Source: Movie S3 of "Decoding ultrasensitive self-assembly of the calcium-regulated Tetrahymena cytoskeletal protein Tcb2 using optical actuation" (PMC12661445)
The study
The authors use patterned 390 nm light to release calcium from a photolabile chelator (DMNP-EDTA) in cell-free solutions of purified recombinant Tcb2, and ask how calcium relates to the protein's self-assembly.

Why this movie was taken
It illustrates an assay combining a calcium indicator with brightfield imaging. There are no cells. Three panels, left to right: Rhod-5N fluorescence with 25 µM Rhod-5N only; Rhod-5N fluorescence with 25 µM Rhod-5N plus 250 µM Tcb2; brightfield of the Rhod-5N plus Tcb2 condition, used to monitor Tcb2 assembly. Rhod-5N is a low-affinity calcium indicator, brighter when it binds calcium; it is shown in grey, with an intensity bar in each fluorescence panel. In the assay, light is projected onto a local region of a thin 1 µl sample; the pulse used for this movie is not stated. A clock in seconds is printed in each panel. Scale bar 100 µm (brightfield panel).

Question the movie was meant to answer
How does the Rhod-5N signal behave in space and time around a light pulse with and without Tcb2, and what, if anything, changes in brightfield?

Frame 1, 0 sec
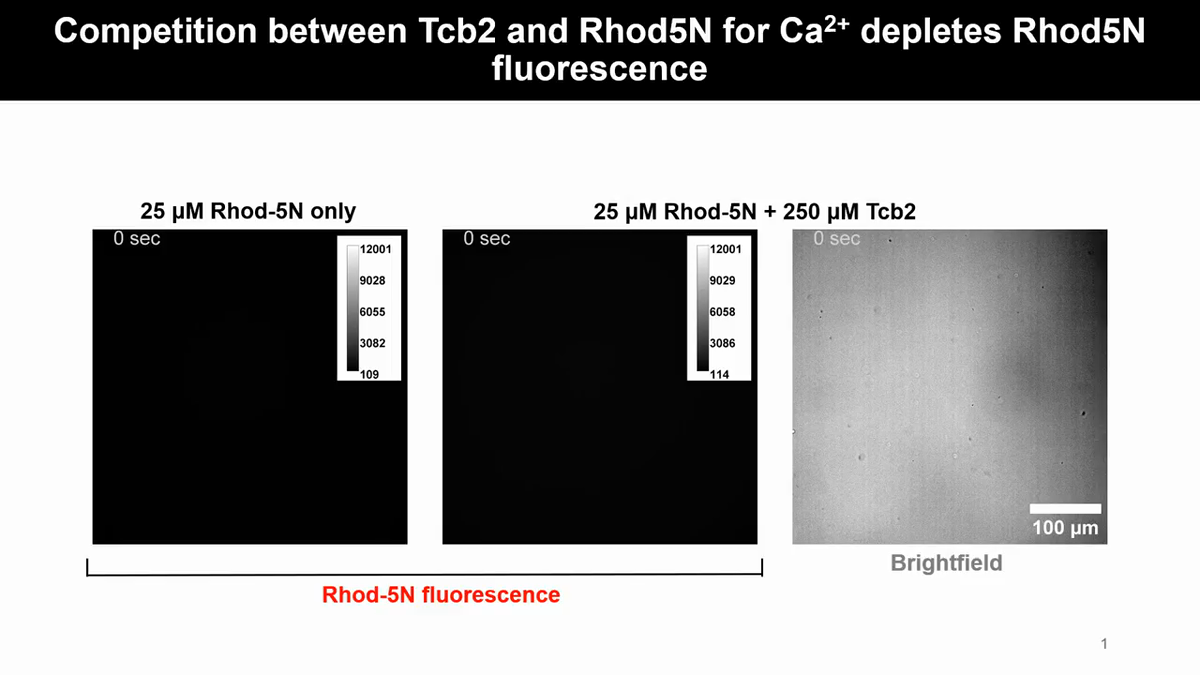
The system is a cell-free calcium switch: a chelator cage, a calcium-binding protein and an indicator share one pool of calcium. Tcb2 is an EF-hand protein of the *Tetrahymena* cortical cytoskeleton, and in earlier work calcium drives the purified protein to assemble into networks. DMNP-EDTA holds calcium with nanomolar affinity until near-UV light cleaves it into fragments that bind only weakly, so a local pulse should create a local calcium source. The freed ions can then diffuse away, be recaptured by unphotolysed cage, or bind Rhod-5N or Tcb2. At 250 µM, with several potential calcium sites per molecule, Tcb2 could outcompete 25 µM of a low-affinity dye. The slide title states this competition as the authors' conclusion; the comparison between panels has to show it.

At 0 s, calcium is probably still mostly caged. Rhod-5N sits near the bottom of its intensity scale with and without Tcb2, so little of it is calcium-bound, though so weak an indicator would miss low free calcium. Tcb2 shows no distinct assembly in brightfield, where there are only scattered specks and uneven, smooth shading. Small soluble oligomers would not be resolved, so this means only that no visible network has formed.

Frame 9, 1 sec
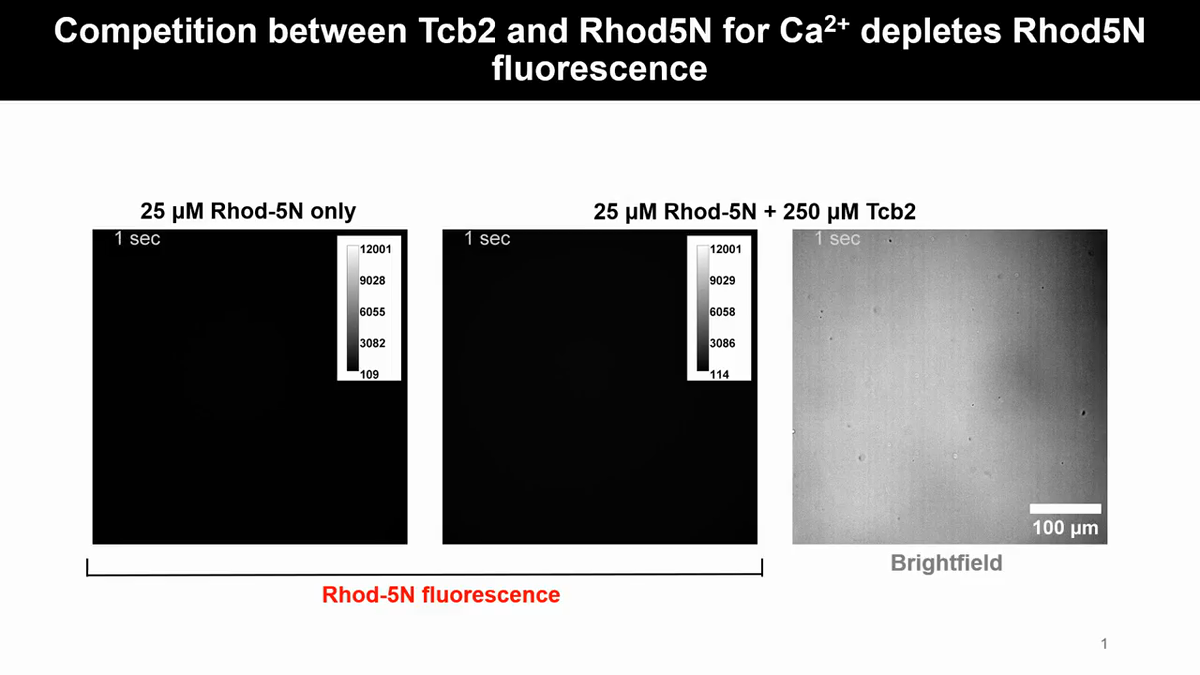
The system holds at its resting state through this first second. Rhod-5N stays near the bottom of its scale with and without Tcb2, so no burst of free calcium large enough for this weak indicator to report has appeared. The simplest reading is that the uncaging pulse has not yet arrived and DMNP-EDTA still holds most of the calcium. A small release taken up by intact cage would look the same, particularly on a display scaled to about 12,000 units.

Tcb2 still forms no visible network, and the brightfield specks keep their places, so bulk flow is not obviously stirring the sample. The steady signal gives a short baseline for both conditions, but the competition between Tcb2 and the dye is not yet tested: with little free calcium to compete for, two equally dark panels are expected whether or not Tcb2 binds it.

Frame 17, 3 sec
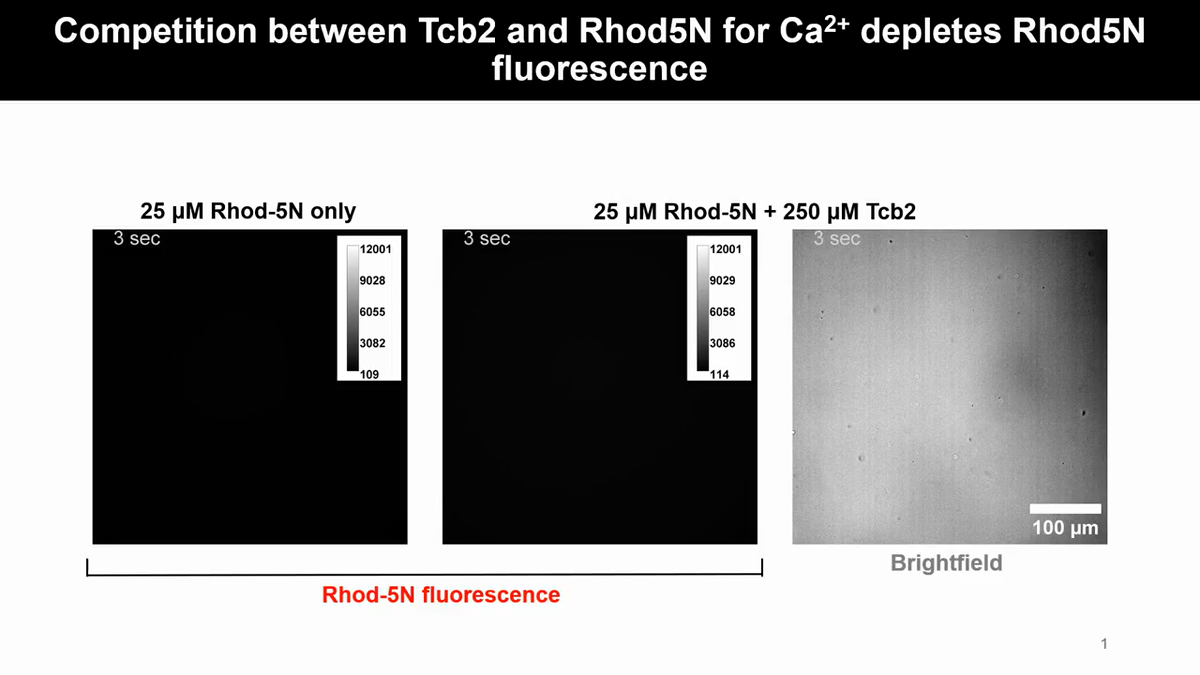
The system did not visibly change between 1 and 3 s. Rhod-5N stays near the bottom of its scale with and without Tcb2, and Tcb2 forms no network or new texture in brightfield, where the same specks sit in the same shading.

The longer baseline does argue against a fast, large calcium leak from the cage. Rhod-5N is excited by green light, which DMNP-EDTA barely absorbs, so imaging itself should release little calcium, and the flat signal fits that. At 250 µM, Tcb2 also does not visibly self-assemble on this timescale while calcium is probably still caged, so concentration alone does not appear to drive rapid network formation. Slow assembly, or oligomers too small to scatter light, would escape notice. The Rhod-5N-only sample is the one to watch for the pulse, since no protein there competes with the dye for released calcium.

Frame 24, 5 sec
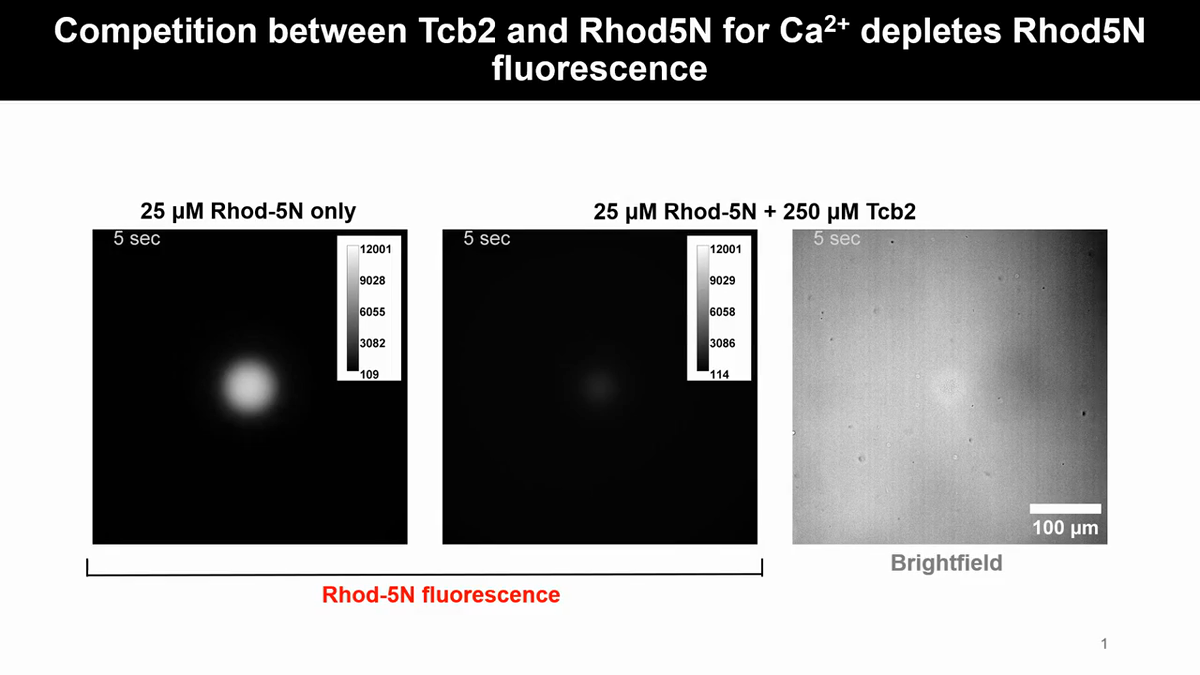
The light pulse has now freed calcium in both samples, and Tcb2 appears to keep most of it from the dye. Between 4 and 5 s, Rhod-5N alone lights up in a disc about 75 µm across, reaching roughly three-quarters of its scale. With Tcb2, the dye rises in the same place by only about an eighth as much at its centre, on nearly the same scale. Tcb2 is tenfold more abundant than Rhod-5N and probably binds with higher affinity, so it would leave little free calcium. A weaker pulse, or Tcb2 dimming the dye directly, could also lower the signal. The soft edge around the dye-only disc fits calcium and bound dye diffusing outward, though beam blur would look similar.

Tcb2 is already starting to assemble: very faint fine granules appear in brightfield within the central 20 µm or so of the lit region. The smooth glow around them, about 45 µm across, is probably leaked actuation light, because the same study's recording of a non-assembling EF-hand 4 mutant also glows smoothly under the beam. Visible assembly thus begins within about a second of calcium release, first where the light is centred.

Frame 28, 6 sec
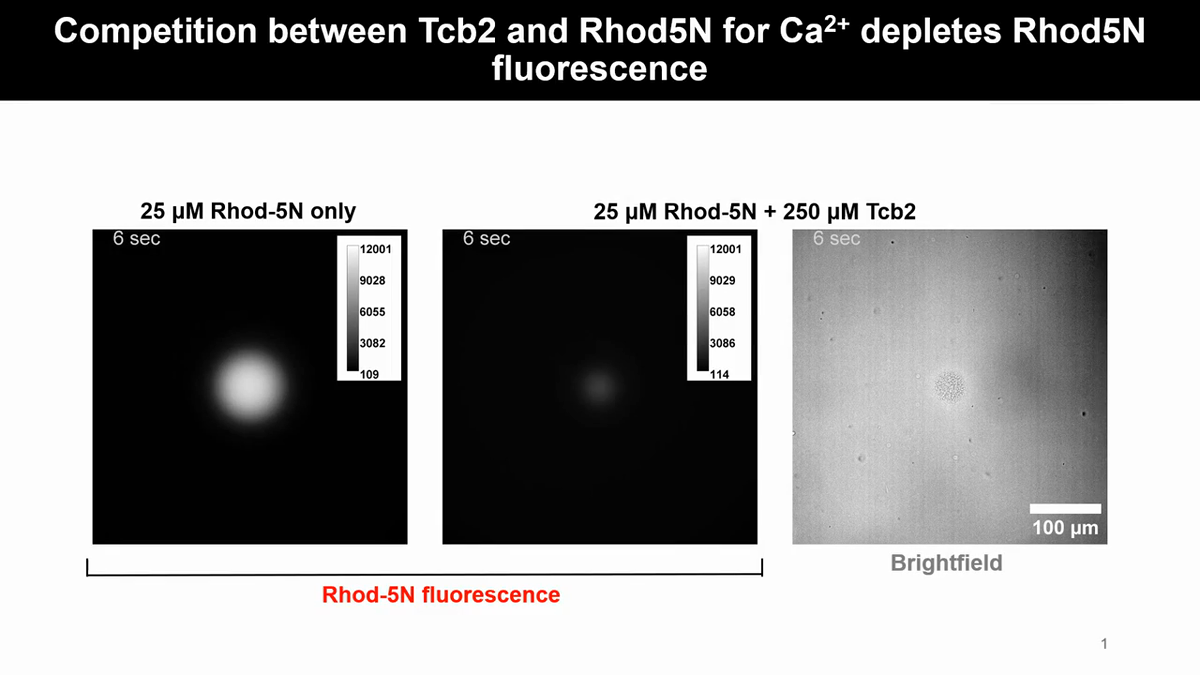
Calcium is probably still being released, because Rhod-5N alone both brightens at its centre and widens, from about 75 to about 100 µm between 5 and 6 s, and its summed signal grows by about 60%. Diffusion of a finished release would normally spread the signal while lowering its peak. The top is also flattening, as expected if the lit zone fills evenly while calcium escapes at its edge. Dye saturation could contribute, but this weak dye, tested in gel particles, keeps responding steeply up to about 0.5 mM calcium (PMC8456324).

With Tcb2, the dye at the centre roughly doubles but reaches only about a quarter of the dye-only rise, and its half-height width stays near 45 µm. Abundant Tcb2 probably captures calcium close to its source, while filling of its sites lets a little more reach the dye. Part of that narrowness could be a dim halo falling below the display range.

Tcb2 assembly has strengthened sharply: the lit region is now a granular patch about 45 µm across with a bright rim. Smooth leaked light would not create this texture. Tcb2 assembles while the dye reports little free calcium, so the dim signal does not mean that little calcium was released.

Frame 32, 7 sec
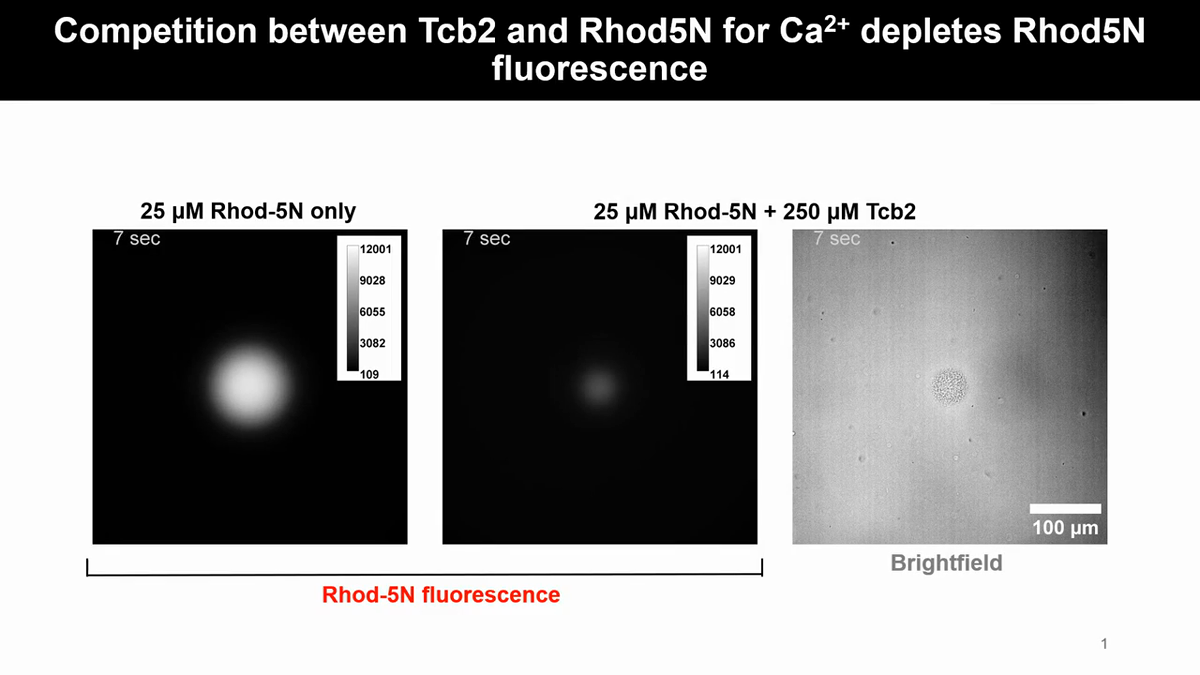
Calcium keeps spreading outward in the dye-only sample, but more slowly. The Rhod-5N disc widens from about 100 to 110 µm, roughly two-thirds of the previous second's gain, while its centre brightens only slightly. A slowing edge is expected for diffusion, as calcium spreads over a larger area and meets intact cage and unbound dye. The summed dye signal still rises by nearly a third, which fits continued uncaging in the lit spot balanced at its centre by escape outward, although leftover calcium spreading onto unbound dye would add to it too.

With Tcb2, the dye at the centre brightens by about a third yet its half-height width stays under 50 µm, so the difference in spread between the samples grows. Tcb2 assembly both strengthens and spreads: the granules gain contrast, and the patch widens by about 6 µm. Its middle stays slightly brighter than its margin, as it would if the actuating light were still on there. Calcium is probably held by Tcb2 near its source, and the assembled protein should itself diffuse little. The photolysed cage is an unlikely source of the texture, because uncaging leaves none with the study's non-assembling EF-hand 4 mutant.

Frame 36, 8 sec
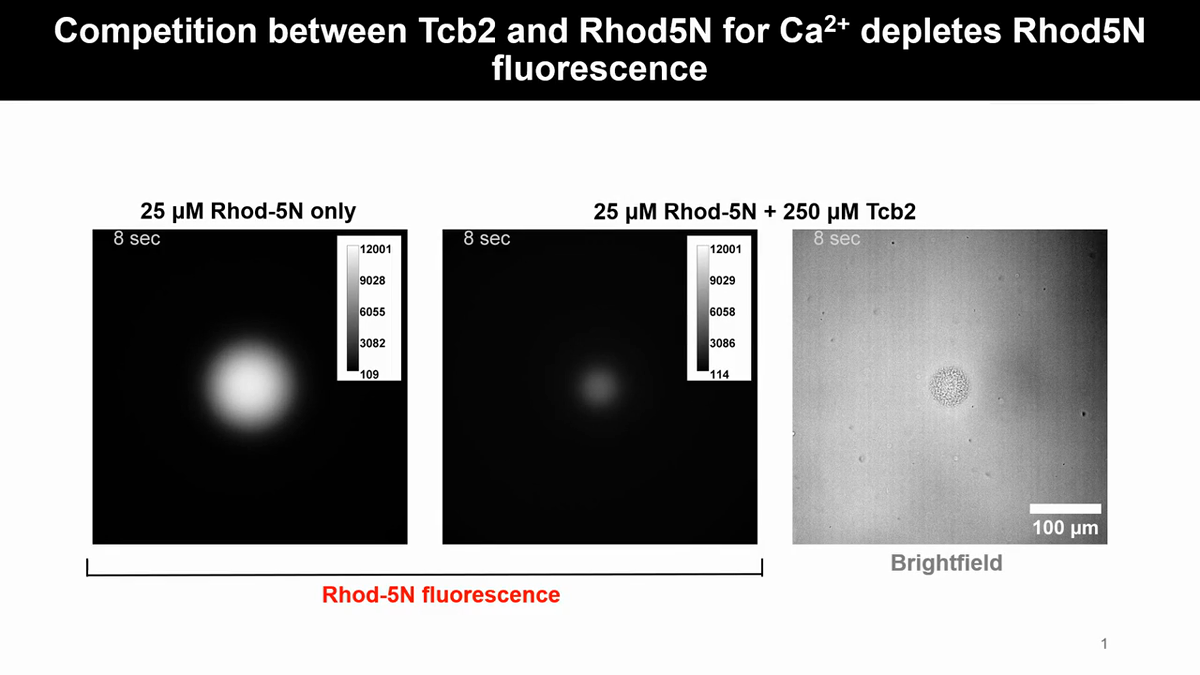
Calcium is still loading dye farther from the source: the Rhod-5N-only disc widens from about 110 to 120 µm, nearly the previous second's gain, while its centre rises slightly. After the large early jump, this slower advance fits diffusion through unbound dye and intact cage. Uncaging probably continues, since the summed dye signal is still climbing about as fast as a second earlier and the middle of the Tcb2 patch still looks lit.

With Tcb2, the dye gains only about 15% at its centre and widens slightly, reaching about a third of the dye-only rise against an eighth at the start. Tcb2 is therefore probably filling up near the source and protecting the dye less completely. The granular Tcb2 patch grows by about 6 to 8 µm to roughly 57 µm, now wider than the lit spot, which was about 45 µm across. Assembly is therefore spreading outward as well as strengthening in place. Probably, calcium passes beyond the protein already loaded at the centre and recruits Tcb2 at the margin, where uptake leaves little for the dye. Slower assembly of margin protein that bound calcium earlier would look similar.

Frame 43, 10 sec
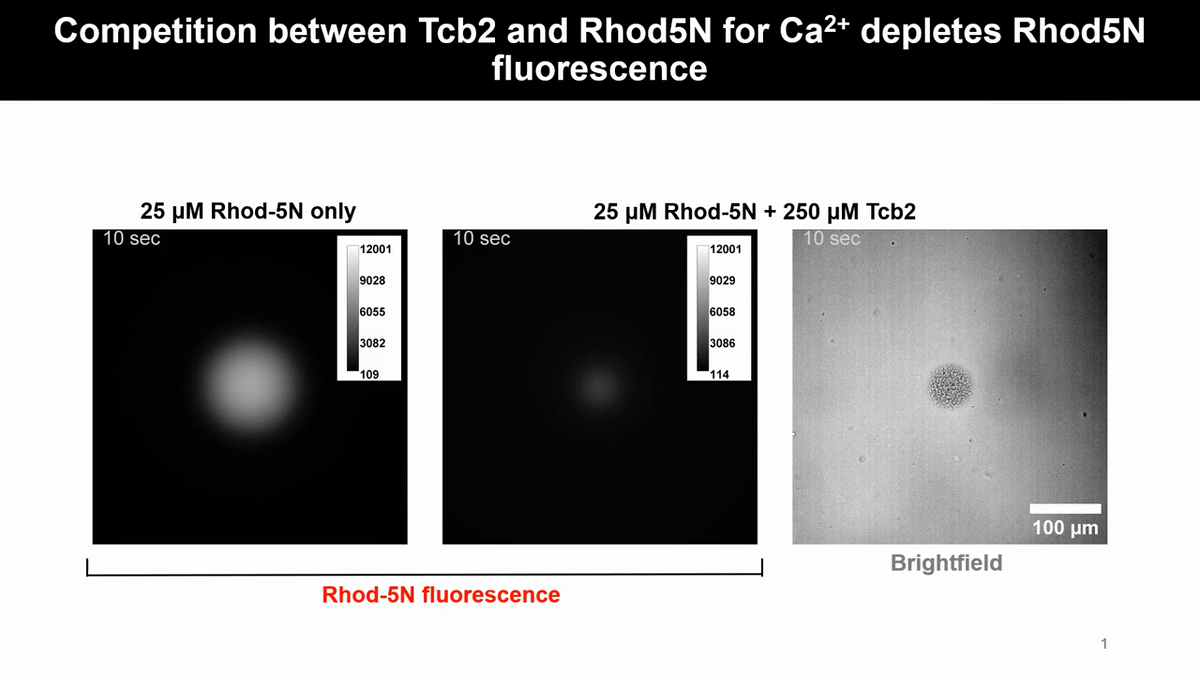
The actuating light has switched off between 9 and 10 s, which ends uncaging and lets calcium sinks take over. Leaked light disappears from the middle of the Tcb2 patch, which turns from slightly brighter than its surroundings to clearly darker. Since the glow first appeared at 5 s, the pulse lasted about 5 s.

Rhod-5N alone still brightens slightly to 9 s, then by 10 s its centre falls by roughly a third while the disc keeps its width. The dye falls by the same fraction from the centre out to about 60 µm, far beyond the lit spot, so loss of fluorescence excited directly by the pulse is unlikely to explain it. Calcium is more likely being recaptured throughout the disc by intact cage, with diffusion helping.

The dye with Tcb2 falls by almost half, mainly at its centre, where Tcb2 probably adds to capture; some loss of pulse-excited signal is possible there. The Tcb2 patch keeps its granules and reaches about 60 µm, confirming real assembly once the light is gone. Tcb2 does not visibly disassemble in this second, perhaps because it retains bound calcium.

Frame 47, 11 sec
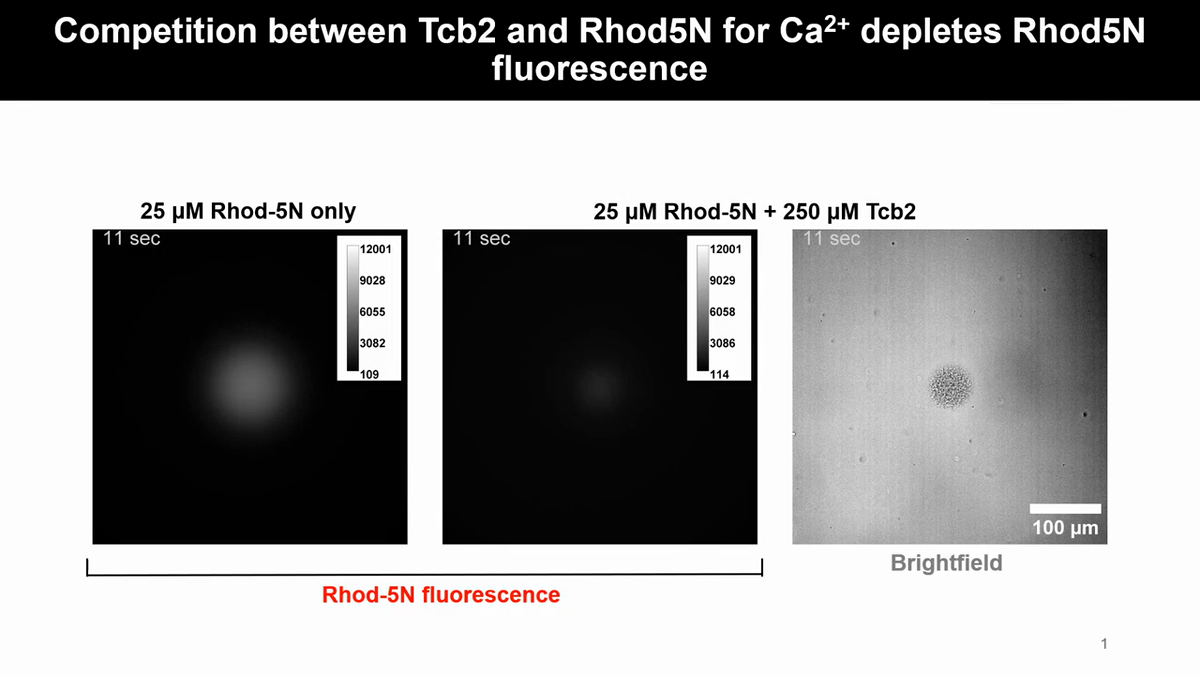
Rhod-5N is still losing calcium after the end of the pulse. In the dye-only sample its centre falls by roughly another 40% between 10 and 11 s, and the disc narrows at half height from about 104 to 94 µm as its edge loses proportionally a little more. Losing pulse-excited fluorescence should cause a single step, so this second drop favours real unbinding as free calcium falls. Diffusion alone should widen the disc as it dims; intact cage, most plentiful around the lit area, is probably recapturing calcium at the edge and diffusing inward, though the spreading tail may lie below the display range.

With Tcb2, the already weak dye spot loses about 40% as well, yet the Tcb2 patch keeps its granules and stays about 60 µm across, no longer growing. Outward assembly thus stops when the calcium source stops. The patch's darkening weakens by only about a tenth, so assembly is falling much more slowly than free calcium, either because Tcb2 retains bound calcium or because the network comes apart slowly after losing it.

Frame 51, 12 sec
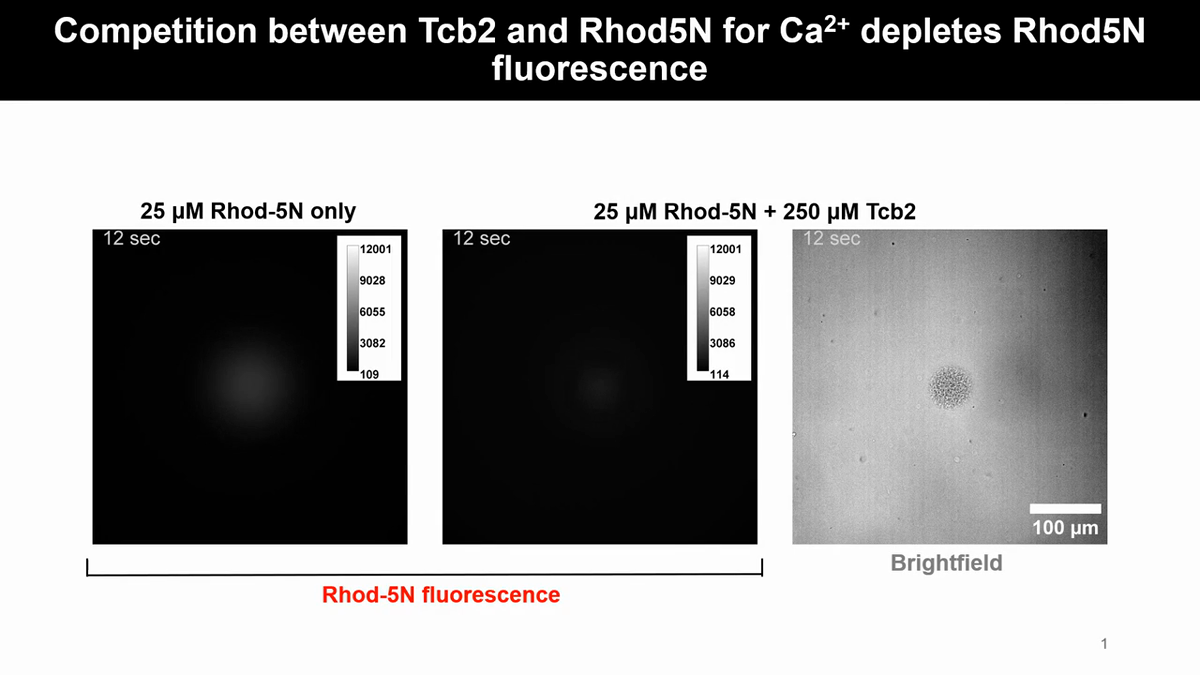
Free calcium keeps falling in the dye-only sample: Rhod-5N at the centre loses roughly another half of its brightness between 11 and 12 s, and the dome fades without visibly widening. A third consecutive drop strengthens the case for real unbinding, since losing pulse-excited fluorescence cannot explain a decline this long. A weak indicator such as Rhod-5N should exchange calcium in milliseconds, so this second-scale fade probably tracks calcium removal by diffusion and recapture by intact cage, rather than slow release from the dye.

With Tcb2, the dye spot loses only about a third, a smaller fraction than in the dye-only sample, so the two are converging. Calcium coming slowly off Tcb2 could sustain this residue, although altered dye background would also slow the apparent fall.

The Tcb2 patch keeps its granules in the same arrangement and its roughly 60 µm width, but it pales: granule contrast falls by about a tenth and the darkening by about 15%, while nearby specks stay sharp. Part of the assembly may be starting to loosen or dissolve, more slowly than free calcium falls. Tcb2's own bound calcium is not measured here.

